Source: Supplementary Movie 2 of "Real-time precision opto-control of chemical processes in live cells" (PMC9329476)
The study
The authors build a laser-scanning microscope (real-time precision opto-control, RPOC) that reads a chemical-specific optical signal at each pixel and, when that signal meets a preset condition, switches a separate control laser onto the same pixel. They test it on particles and in cultured cells.

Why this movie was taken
It is part of the basic tests of how pixels are selected in moving, living samples. The cells are live MIA PaCa-2 human pancreatic cancer cells; no drug or photoswitchable compound is mentioned for this movie. Left: stimulated Raman scattering (SRS) image of the lipid CH2 stretching vibration at 2855 cm-1, label-free; brighter means more signal, and the paper uses it to image lipid droplets. Right: active pixels (APXs) in the same field, shown white on black, the pixels at which the control laser is turned on because the SRS signal passes a voltage threshold (value not stated for this movie). 100 frames, 2.2 s per frame, about 220 s. No clock or scale bar is printed; scale not stated.

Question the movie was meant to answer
Where do active pixels appear over time, and how do their positions relate to the lipid signal in the live cells?

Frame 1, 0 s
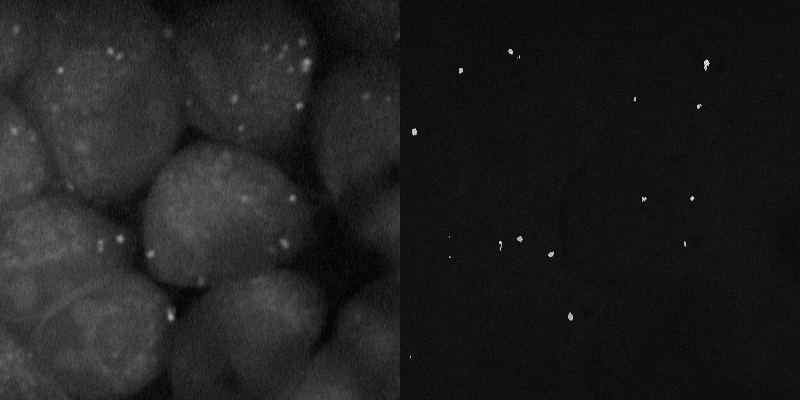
These MIA PaCa-2 pancreatic cancer cells lie packed together and store neutral lipid in droplets: cores of triacylglycerol and sterol ester wrapped in a phospholipid monolayer. From other work, droplets form at the ER, grow or shrink as fatty acids are stored or released, and move by thermal jostling plus occasional motor transport along microtubules. Their dense CH2 bonds give strong SRS signal at 2855 cm-1 without a label, while ER and other membranes, along with some protein signal, give the cytoplasm a weaker haze.

At the start, the cells look intact and hold only a few small droplets each, scattered through the cytoplasm and often near the cell edge. One cell has a looser cluster on one side. In some cells a rounded nucleus is outlined by brighter, probably ER-rich cytoplasm.

Active pixels coincide with the brightest droplets, leaving nearly all cytoplasm and nuclei unselected. Several dimmer droplets, including most of that cluster, are missed; they are probably smaller or partly out of focus. A few tiny active specks fall in membrane-rich cytoplasm without an obvious droplet, perhaps small lipid structures or noise crossing the threshold. The test is whether selection follows droplets as they move.

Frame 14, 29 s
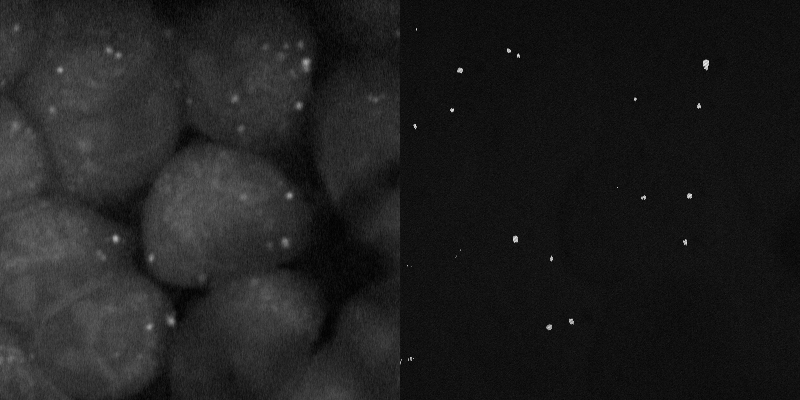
The droplets are jostling inside cells that otherwise hold still. Neighbouring droplets shift by about their own width or less in different directions, which argues against stage drift and fits thermal motion in a crowded, cytoskeleton-filled cytoplasm. I see no long directed run that would point to motor transport.

The clearest event is in the lower-left cell, where a droplet appears just inside the edge, beside the one already there. It is only a speck of active pixels at 20 s but is fully selected at 24 and 29 s. Lipid synthesis could hardly fill a droplet in a few seconds, so it probably moved into focus from another depth. The edge droplet itself fades to a speck at 4-7 s and recovers by 13 s, again too fast for lipid turnover. In the cell above, the dimmer object beside the bright droplet resolves into two faint neighbours and has only isolated active specks after 2 s, while another droplet in the upper-left cell becomes mostly selected.

Active pixels therefore follow the droplets as they move. Their patch size flickers, so it reports focus and threshold crossing as well as lipid content. Isolated specks come and go, but they fall on spots that stay locally brighter in the frames between, so they probably mark small lipid-rich structures near threshold, with noise deciding when each crosses.

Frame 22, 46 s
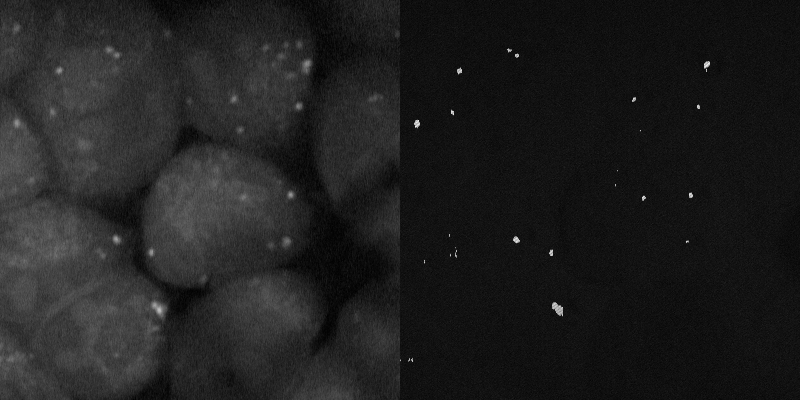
The lower-left cell gathers several droplets at its edge. The outer of the two droplets seen there at 29 s moves inward along the margin by about two droplet widths over 17 s, mostly by 35 s. That shift is larger and more consistent than the jostling elsewhere, so motor transport or local movement of the cell edge is possible, but one short run cannot settle it. The inner droplet stays put and fades below threshold by about 40 s, probably leaving focus, so it does not appear to merge with the outer one. Meanwhile the active patch enlarges and becomes two-lobed by 44 s, suggesting that another droplet has come into focus alongside. They look like touching droplets; fusion is not shown.

Selection follows this movement. In the central cell, a droplet near the far margin stays visible but shrinks to an active speck.

Some specks recur in the same bright, probably ER-rich cytoplasm, where lipid signal may sit near threshold.

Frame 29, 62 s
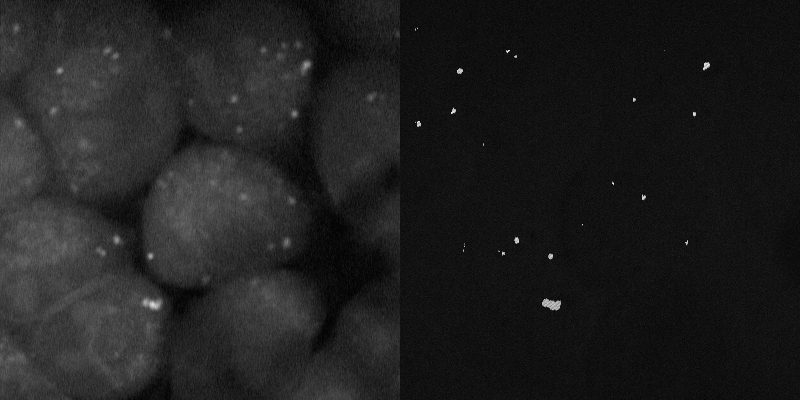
The droplets at the lower-left cell's edge behave as a tethered group. Between 46 and 57 s the two-lobed cluster swings from a slanted to a nearly flat arrangement and shifts inward by about one droplet width, then largely holds. Separate bright lobes persist at 62 s, which fits contact or shared anchoring, perhaps to ER or cytoskeleton. The lobes alone cannot exclude early fusion: in chemically triggered adipocyte droplets, which are larger, membranes joined within about 10 s but most fused pairs took up to about 100 s to become one sphere (PMC3009727). Unprompted fusion was rare in the cells of that study, which favours contact here. The swing could also include a droplet changing depth.

In the upper-right cell, a margin droplet drifts by about its own width, mostly after 53 s, and its active patch follows.

The dimmer pair in the cell above the lower-left one, showing at most specks since 4 s, regains a full active patch at 53 s. Its return favours changing focus over lipid loss. Conversely, the central cell's upper far-margin droplet dims and loses selection after 53 s while remaining visible: the threshold can miss a droplet that is still there.

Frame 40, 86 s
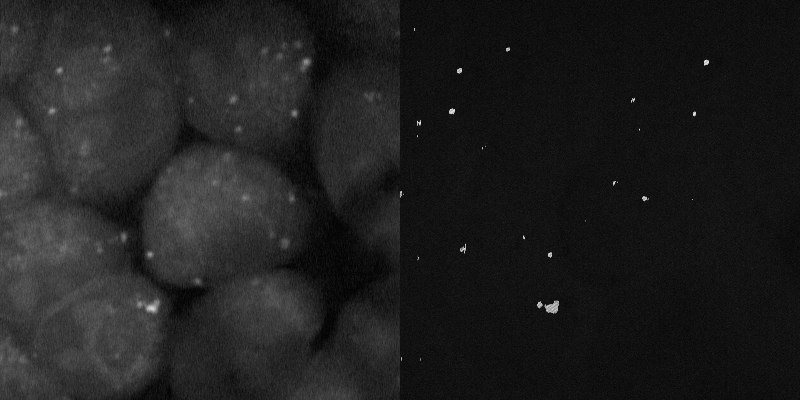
The lower-left cell's edge cluster loosens instead of merging. Its droplets stay in contact through 84 s while the shared outline changes from frame to frame. By 86 s a small inner droplet has its own active patch, with a narrow gap separating it from the larger, still lobed group. This supports my view that these are touching droplets, at least three of them, that had not fused; the gap could reflect sideways movement or a change in depth.

In the cell above, the bright margin droplet creeps just over one droplet width outward between 68 and 79 s while its signal falls by about a third, and its active patch shrinks to a speck by 79 s, probably because it leaves focus as it moves. Deeper in that cell, recurring specks gather into a small patch by 86 s, favouring a real lipid-rich structure near threshold, not pure noise.

The central cell's lower-margin droplet shifts along the edge by about one and a half droplet widths between 66 and 81 s, with about half of that in one step at 70-73 s. A brief hop is compatible with either transport or release from local confinement. It crosses threshold clearly only at 81-84 s and is unselected at 86 s, although plainly visible.

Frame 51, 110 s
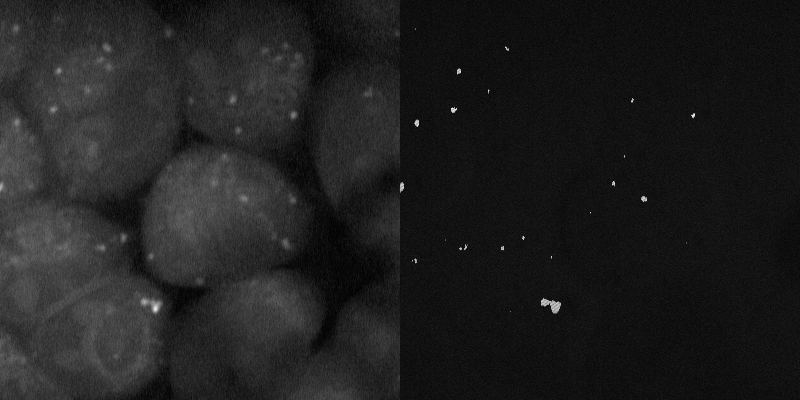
Droplets in several cells are moving into and out of the focal plane, probably through small changes in depth, while the cells hold their places. In the upper-right cell, the bright margin droplet fades from about 95 s and loses its active pixels by 106 s, though a dim trace remains. Over the same time a dim neighbour travels steadily about two droplet widths toward it, from 88 to 110 s, so the group is rearranging sideways as well as in depth; motor pulling or local cytoplasmic movement could do this. The central cell's lower-left margin droplet stays selected through 103 s, then drops to at most a speck. Conversely, in the cell above the lower-left one, the inner pair is selected again from 95 s, and a droplet at the lower left-edge cell's border gains a large active patch from 99 s, both too abruptly for lipid synthesis. The staggered timing favours individual droplet movement, but the lower-left cell's nuclear outline also looks crisper, so a slight focus drift may contribute.

The lower-left edge cluster closes its gap by 95 s, and its lobes then rearrange. Distinct bright lobes remain at 110 s, so this is renewed contact rather than demonstrated fusion. The joined active patch shows that selection cannot by itself count touching droplets.

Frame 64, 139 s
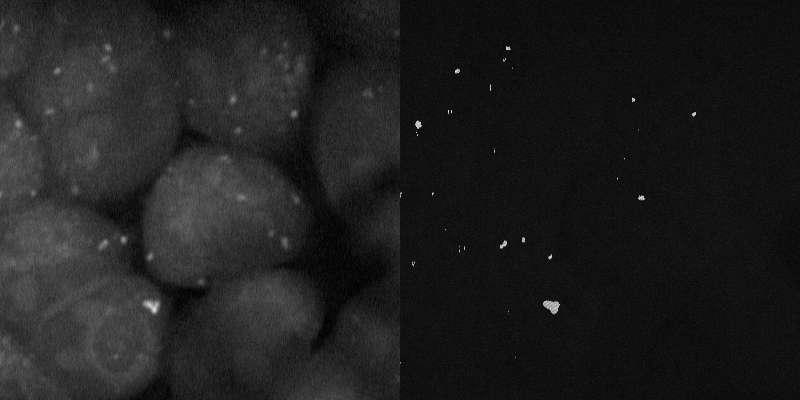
The lower-left cell's edge droplets pivot as a group without clearly fusing. Their joined outline contracts until about 117 s, then tilts by roughly 25 degrees between 123 and 134 s at nearly constant length, and swings most of the way back by 139 s with separate bright lobes still visible. A fused droplet should round up progressively, so reversible tilting looks like droplets turning around shared contacts, perhaps partly in depth. The group barely moves along the margin, consistent with tethering.

In the cell above, the inner pair lengthens, and its active patch alternates between single and paired spots, as expected for two small droplets jostling near the resolution limit.

The central cell's lower-left margin droplet is steadily selected again from about 112 s, so its earlier loss did not mean lipid breakdown. In the upper-left cell, a diffuse droplet grows to a full active patch by 125 s and is back to specks or nothing by 136 s, while one in the central cell fades to specks and the left-border droplet loses most of its large patch. Meanwhile a small droplet at the left-edge cell's lower corner becomes selected from 119 s. These opposite changes favour individual depth shifts over uniform focus drift, although tilt or noise near threshold could contribute.

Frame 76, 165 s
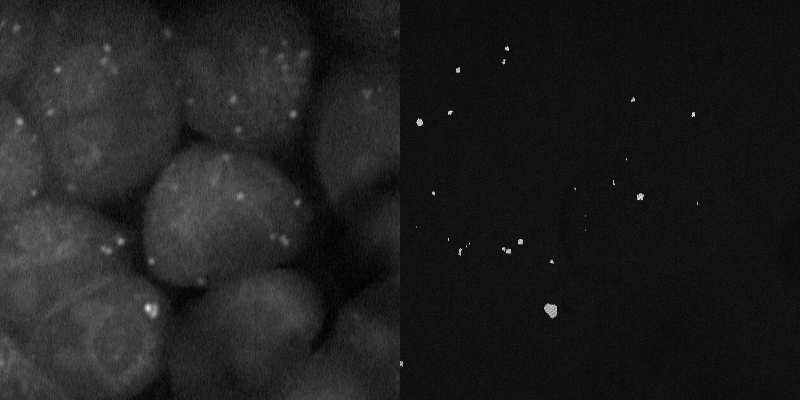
Two droplets near the margin of the cell above the lower-left one overlap and then come apart, so they probably swing around each other without fusing. Their slanted, joined active patch becomes a side-by-side pair by 147-152 s, then a single bright, round spot at 154-161 s. That alone would look like fusion, but two smaller spots return by 165 s. Fused droplets should not separate so readily. The pair's summed lipid signal rises only by about a quarter and then falls back, as expected if one passes above the other near the focal plane.

This also cautions against reading the lower-left cell's edge cluster as fused. Its wedge opens into a V at 147-152 s and closes to a compact patch by 165 s, but its lipid signal remains uneven, with one bright lobe beside a dimmer one.

Elsewhere, the small droplet at the left-edge cell's lower corner stays selected in every frame, while an upper-left cell droplet flickers as specks before forming a clear patch at 165 s. The central cell's upper far-margin droplet regains selection at 154-161 s, then shrinks to a speck, again fitting small depth shifts. From about 156 s this droplet and the one on the opposite margin each shift the same way along the cell edge by a large part of a droplet width while the cell outline holds, so cytoplasm near the margins may be moving locally.

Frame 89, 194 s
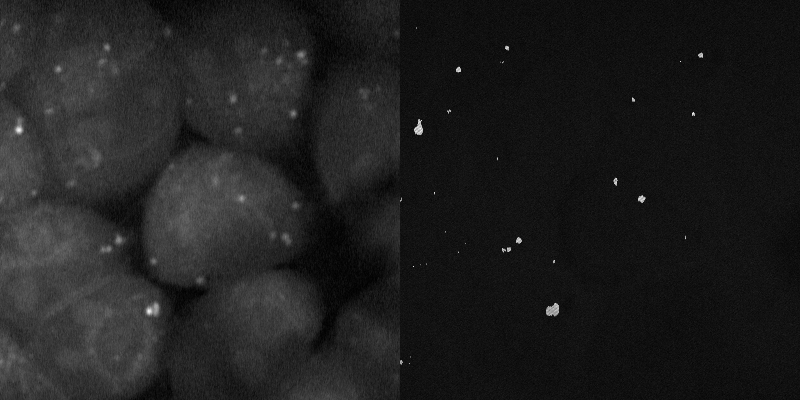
A lipid droplet in the cell at the left edge starts moving inward from the cell margin, the clearest directed movement so far. It was already dimly visible, nearly still, close to the margin; at 178-180 s it brightens, crosses threshold and sets off. By 194 s it has covered about three droplet widths along a nearly straight path, bringing it beside the droplet selected there since early on, which has stayed within about one width. Its lipid signal climbs several-fold on the way, too fast for lipid synthesis, so it is probably travelling obliquely into focus. The steps nearly all point the same way, which favours motor transport over thermal motion, although no motor or microtubule is seen. The active patches join at 189 s into a bright teardrop by 194 s, but the two centres remain more than a droplet width apart: fusion is not shown.

The pair above the lower-left cell turns from side by side to nearly stacked by 180-185 s and back by 194 s, strengthening the case for unfused droplets pivoting around each other. The lower-left edge cluster likewise settles as two distinct bright lobes.

A margin droplet in the upper-right cell is selected from 187 s, and the central cell's upper droplet is clearly selected at 194 s, probably as small depth shifts carry them over threshold.

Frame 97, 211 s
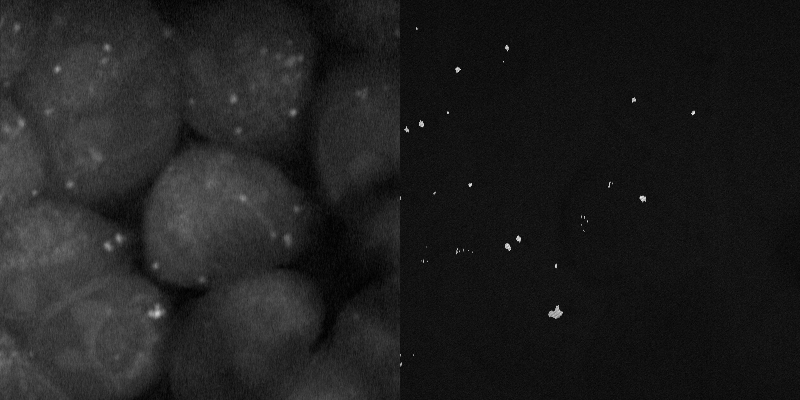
The moving droplet in the left-edge cell passes its neighbour and continues deeper into the cell, so the joined patch at 194 s was not fusion. It leaves the smaller, stationary droplet behind, nearer the margin. Their active patches separate at 205 s, and by 211 s their centres are more than two droplet widths apart. Since 178 s it has travelled about five droplet widths along a nearly straight line, while its signal peaked at 194 s and has fallen since, as if it crossed the focal plane at an angle. Thermal jostling rarely gives so long a run without reversal, so motor transport is likelier, though not shown; in Huh-7 cells droplets make directed runs along microtubules in both directions (PMC3815211).

The lower-left edge cluster closes into one compact patch by 196-200 s, then spreads into several lobes by 209-211 s, again behaving as tethered, unfused droplets. The pivoting pair in the cell above becomes one oval spot at 211 s; having seen this reverse before, I read it as overlap.

The upper-right margin droplet loses selection by 196 s, so its return was brief; another in that group crosses threshold at 207-209 s. Specks gather in the central cell's bright cytoplasm from 205 s, probably as membrane-rich signal hovers near threshold: active pixels do not mark only distinct droplets.

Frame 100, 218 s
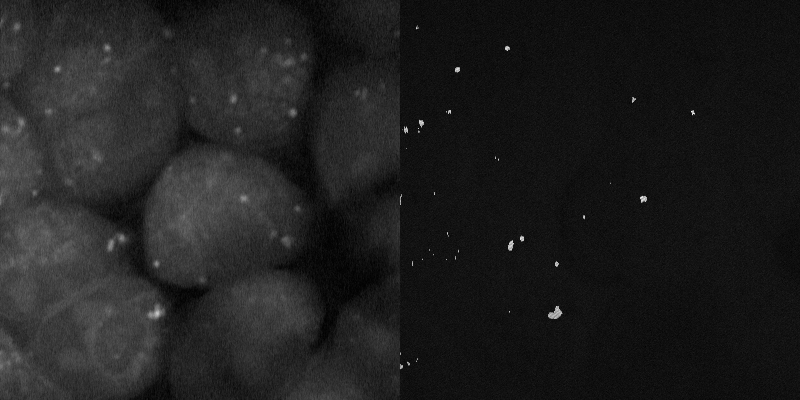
The pair of droplets near the margin of the cell above the lower-left one separates again, so its single spot, brightest and roundest at 213 s, was overlap, as suspected. The spot lengthens from 216 s, and by 218 s two lobes sit one above the other in the lipid signal, although their active pixels remain joined. Thermal pivoting around a shared contact, partly in depth, is probably enough to explain this.

The left-edge cell's two droplets stay apart, and the one that moved inward has now almost stopped, as a droplet would when a run ends. It breaks into specks at 213 s and partly recovers by 218 s; small active spots beside the droplet nearer the margin may mark dim lipid between them. The lower-left edge cluster only reshapes slightly and stays tethered.

In the upper-left cell, a margin droplet loses selection at 213 s but remains dimly visible, while the central cell's lower-left margin droplet regains a full patch. The central cytoplasmic specks condense into one small patch at the same place by 218 s, so a faint lipid-rich spot lying near threshold is more likely than noise scattered at random.

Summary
These pancreatic cancer cells keep neutral lipid in small droplets whose dense CH2 bonds stand out from membrane- and protein-rich cytoplasm. Over 218 s the cells hold their places while most droplets jostle by about their own width, as expected for thermal motion in crowded cytoplasm. The clearest exception is in the left-edge cell at 178-213 s: a droplet moves from near the margin about five droplet widths inward along a nearly straight path, passing a stationary neighbour, which favours motor transport. Shorter shifts occur along the lower-left cell's edge at 29-57 s and in the upper-right cell at 88-110 s. The lower-left cluster gathers by 46 s and keeps rearranging to the end without demonstrated fusion, and a pair in the cell above overlaps and parts by 165 s and again by 218 s. Droplets brighten and fade within seconds, too fast for lipid synthesis to be likely; small depth shifts probably explain most of this, with possible slight focus drift. One central-cell droplet slowly brightens by about half while its active patch roughly doubles. Movement toward focus is likelier than growth, but a single plane cannot tell. I see no sign of cell damage.

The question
Largely answered. Active pixels appear mainly on the brightest lipid droplets and follow them in the same frame without visible lag, leaving most cytoplasm and nuclei unselected; about nine-tenths of active pixels lie in droplet-sized patches. This is clear at 0 s, in the lower-left cluster at 62, 110 and 194 s, and in the left-edge pair at 185 and 211 s. The match is incomplete: visible droplets are missed, as in the upper-right cell's group at 0 and 218 s, touching or passing droplets share one patch, and specks fall in bright cytoplasm without an obvious droplet. Selection thus reports signal above threshold, not droplet identity. The movie does not show the control laser's action, and the unstated threshold and single plane prevent measuring accuracy for droplets.

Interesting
First, the left-edge droplet waits near the margin, runs inward past its neighbour and almost stops. I am confident of the directed run, less so of its cause. Another movie of the same cell line shows a droplet making quick displacements, one with a reversal, and then jittering in place. Droplet tracking with a microtubule label, before and after nocodazole, would test for motor transport.

Second, the lower-left cluster stays together for almost three minutes while changing shape, and droplet pairs overlap and separate. Their coats may resist fusion, a tether may hold them, or some may simply pass at different depths. Unprompted fusion was rare in other cells (PMC3009727). Separation is clear; true contact is uncertain. Volumetric SRS, or exchange of a fluorescent lipid after photobleaching one droplet, could distinguish these.

Third, specks recur at fixed places in bright cytoplasm, notably in the cell above the lower-left one. These places stay locally brighter in intervening frames, so pure noise is unlikely; small droplets, out-of-focus droplets or dense ER remain possible. ER and neutral-lipid labels, with and without oleate feeding or DGAT inhibition, would test for new droplets.

